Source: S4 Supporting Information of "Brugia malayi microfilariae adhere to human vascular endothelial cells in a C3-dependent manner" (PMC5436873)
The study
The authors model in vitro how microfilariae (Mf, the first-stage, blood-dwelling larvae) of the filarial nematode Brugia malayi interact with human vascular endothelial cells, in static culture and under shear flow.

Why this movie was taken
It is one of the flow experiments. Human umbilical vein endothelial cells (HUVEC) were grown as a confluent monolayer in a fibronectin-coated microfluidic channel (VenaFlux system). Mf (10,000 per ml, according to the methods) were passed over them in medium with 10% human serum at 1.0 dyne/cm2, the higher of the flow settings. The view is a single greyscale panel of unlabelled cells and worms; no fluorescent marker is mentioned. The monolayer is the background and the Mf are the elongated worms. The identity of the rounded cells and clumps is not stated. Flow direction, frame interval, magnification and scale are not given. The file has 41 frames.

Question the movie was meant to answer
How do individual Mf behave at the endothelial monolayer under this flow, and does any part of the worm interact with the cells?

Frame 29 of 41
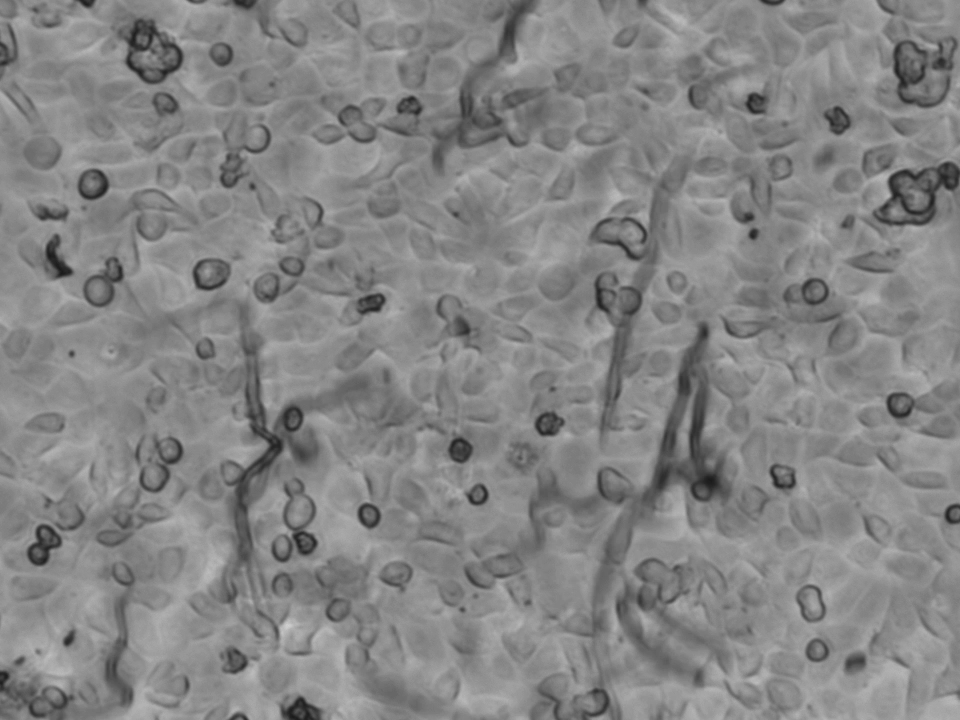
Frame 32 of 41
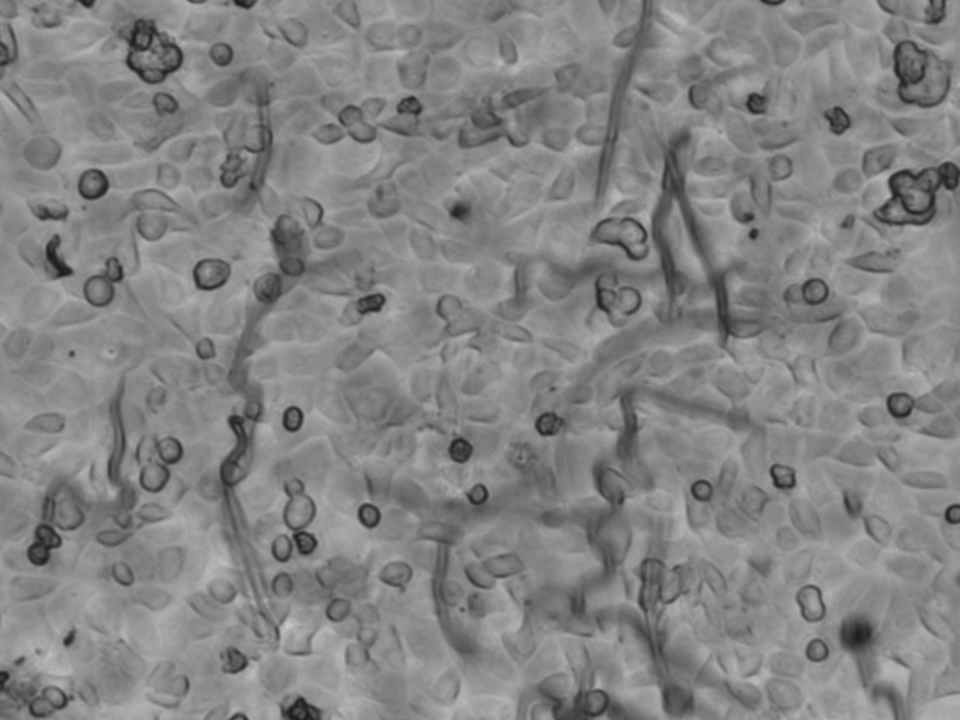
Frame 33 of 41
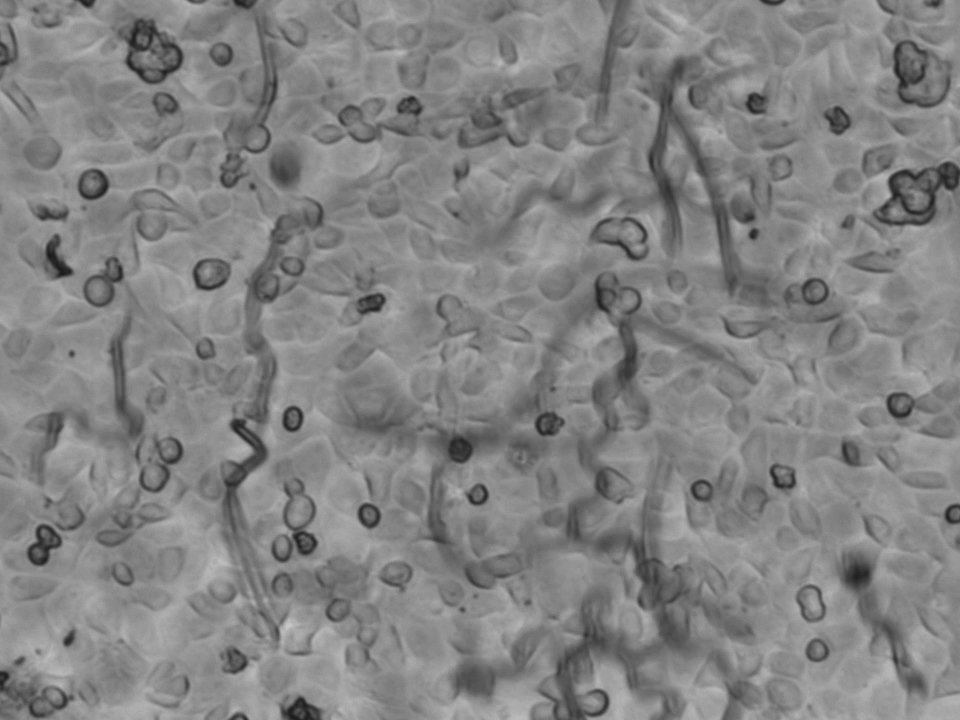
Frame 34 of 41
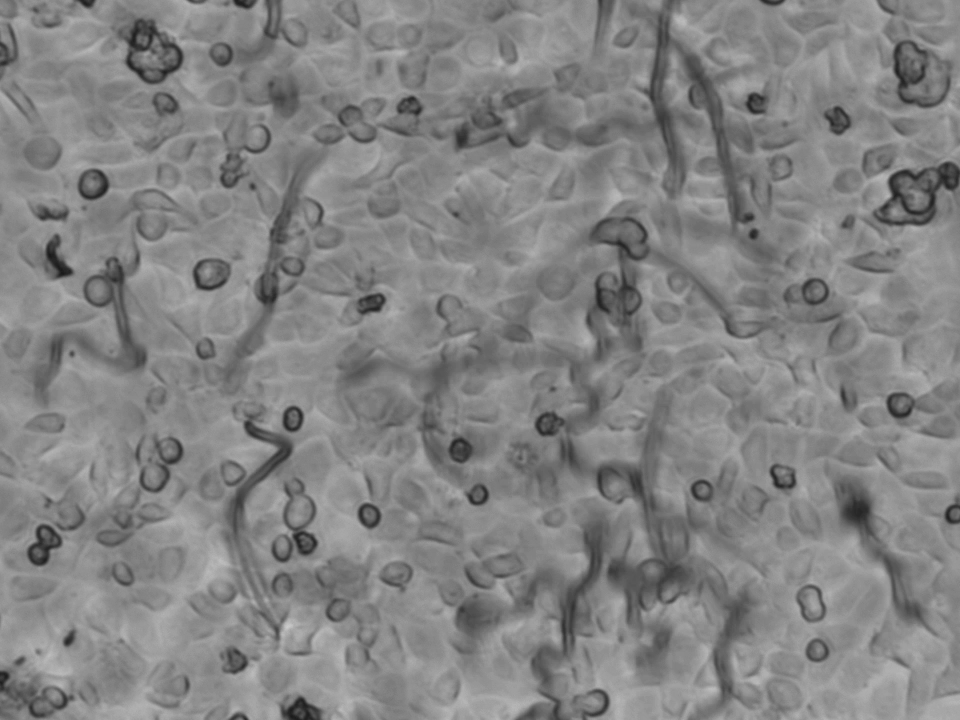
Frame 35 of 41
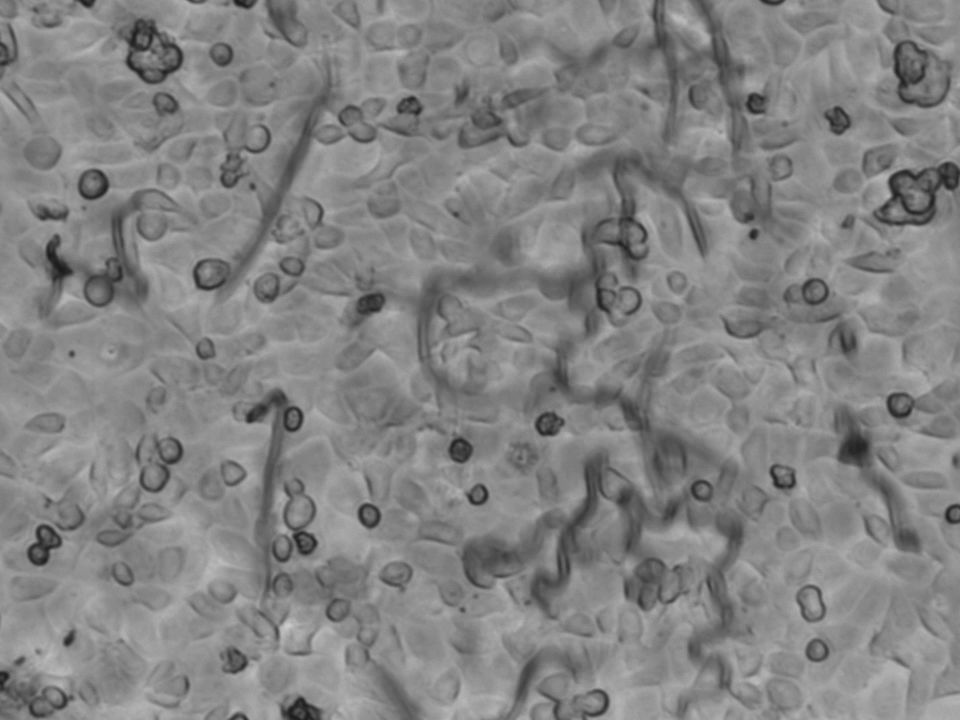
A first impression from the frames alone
A larva gripped at its downstream tip, until its body is swept past the contact and the tip peels off. A body lying upstream of a tip contact is loaded in compression, which favours buckling. The frames show kinking, a zigzag, then a hook in which the body has gone past a nearly stationary tip, followed by tip release at frame 37 and loss of the remaining restraint by frame 38. This suggests a small grip that holds while the body pushes along it and fails when the body pulls on it from downstream. That would make hold time depend on body orientation and bending as well as on bond strength. The downstream stretch is also darker than the pale upstream body from about frame 22, so it may lie at a different height or be pressed against the cell.

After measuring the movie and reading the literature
One larva's tip holds while its body folds
In one blood-worm larva (the only arrested one found in this movie) the downstream tip stays at one cell for about 20 frames while the body kinks, is swept past the tip into a hook and then comes loose, but the other end was also restrained, so the movie cannot show that the tip's grip is weaker in one pulling direction.

What cannot be tested comes first: this is one event in the one arrested microfilaria that the movie contains, with no paralysed worms, no change of shear and no force measurement. Cause and grip strength therefore stay open.

The sequence described by the first reader is real. The downstream tip sits at a small flat cell from frame 16 to 36, within about 15 pixels wherever it can be read, while free objects travel about 70 pixels per frame. The half of the body next to it folds: end-to-end distance over contour falls from 0.93 in frame 31 to 0.50 in frame 36. No other worm is present in frames 34 to 36, so the hook is one animal. The tip then jumps 70 pixels between frames 36 and 37, and from frame 38 the whole worm leaves.

The mechanical reading needs changing. The upstream end is also restrained: nearly still in frames 30 to 34, then creeping 20 pixels per frame or less until frame 37. The upstream half stays straight, as if held from behind with slack collecting in front. The rear end moves just before the hook forms. So the worm is not simply compressed against a single grip, although faint contrast means the rear restraint could be drag on the floor.

Part of the bending may be the worm's own. In frames 31 to 34 the bends move away from the tip, and mid-body patches move against the flow by 10 to 20 pixels per frame. Against this, only four frames show it, a second worm crosses in three, and in frames 35 and 36 the bend no longer travels, which fits passive sweeping. In static culture end-held worms also bend strongly.

The idea that the grip fails when the body pulls from downstream is not established. Load turned and rose together when the rear slipped. In the companion movie at the same shear, neither of two arrested worms released in 30 frames, one with its body mostly downstream of its two ends; it is an imperfect control, because both ends share the load and they wander. The darker front flattens on release, but focus alone cannot show pressing on the cell.

The paper mentions a worm in this movie attempting to adhere by its anterior end, and one- or two-ended binding. I found no account there of the folding, the rear restraint or the release order. Borrelia show a related attach-and-release cycle. This is a modest new detail of a reported event.

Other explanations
1. Passive compression buckling of a worm gripped only at the downstream tip (first reader). For: tip fixed, downstream half folds, final fold in f34-36 goes with the flow. Against: upstream end also restrained; bends travel against the flow in f31-34; end-held worms bend without flow. As the whole cause 0.15; contributing to f34-36 likely.
2. Grip that fails when the body pulls from downstream. For: release about two frames after the hook forms. Against: 1 event, no force, the upstream end slipped at the same time so load rose as well as turned; in S3 the right-hand worm's body lies mostly downstream of, or beside, its two ends for 30 of 30 frames at a flow of about 70 px/frame without release. That is not a clean control: its ends wander by some 25-30 px, two ends share the load, and in several frames (11, 25-28) a loop lies upstream. Likelihood 0.15.
3. Collision by worms passing in f27-33. For: timing. Against: the fold deepens after they have left. As trigger 0.35, sole cause 0.05.
4. Tip only trailing from an upstream anchor. For: explains f16-25, straight and trailing. Against: stationary tip while the body passes it in f34-36. 0.05 for the whole event.
5. Imaging artefact or overlap: below 0.03.
6. Darkness as pressing on the cell: a focus or height gradient fits equally; cannot tell.

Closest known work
Nearest: PMC5436873 (opened): same event, end-specific adhesion under flow. Left as new: folding, hook, release order and rear restraint in one worm.
PMC8868237 (opened): review citing in vivo anterior-end adherence of B. malayi Mf to endothelium; no dynamics.
PMC2542414 (opened): Borrelia tether by part of the body and are displaced by flow; same attach-detach cycle, but a bacterium and no fold at a downstream tip.
PMC11178357 (opened): self-buckling of cyanobacterial filaments by their own propulsion; same mechanics, no flow-loaded grip.
PMC6603047 and PMC3510151: seen in search lists only; different stage or question.

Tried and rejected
Overlapping worm as maker of the hook: rejected for f34-36. Stage drift: rejected. First flow-tracking script returned nothing, replaced in a check. Automatic tip detection failed when worms crossed or the apex passed, so tips are hand-seeded. Shortest-path trace in a check cut corners; waypoints added in a check. Automatic S3 outline merges the worm with nearby cells and shadows, so its centroid and edge values were not used; S3 positions are by eye. Pale upstream stretch as an empty sheath: not testable. My earlier wording that the S3 worm lies downstream of its ends in all frames was too strong and is narrowed.

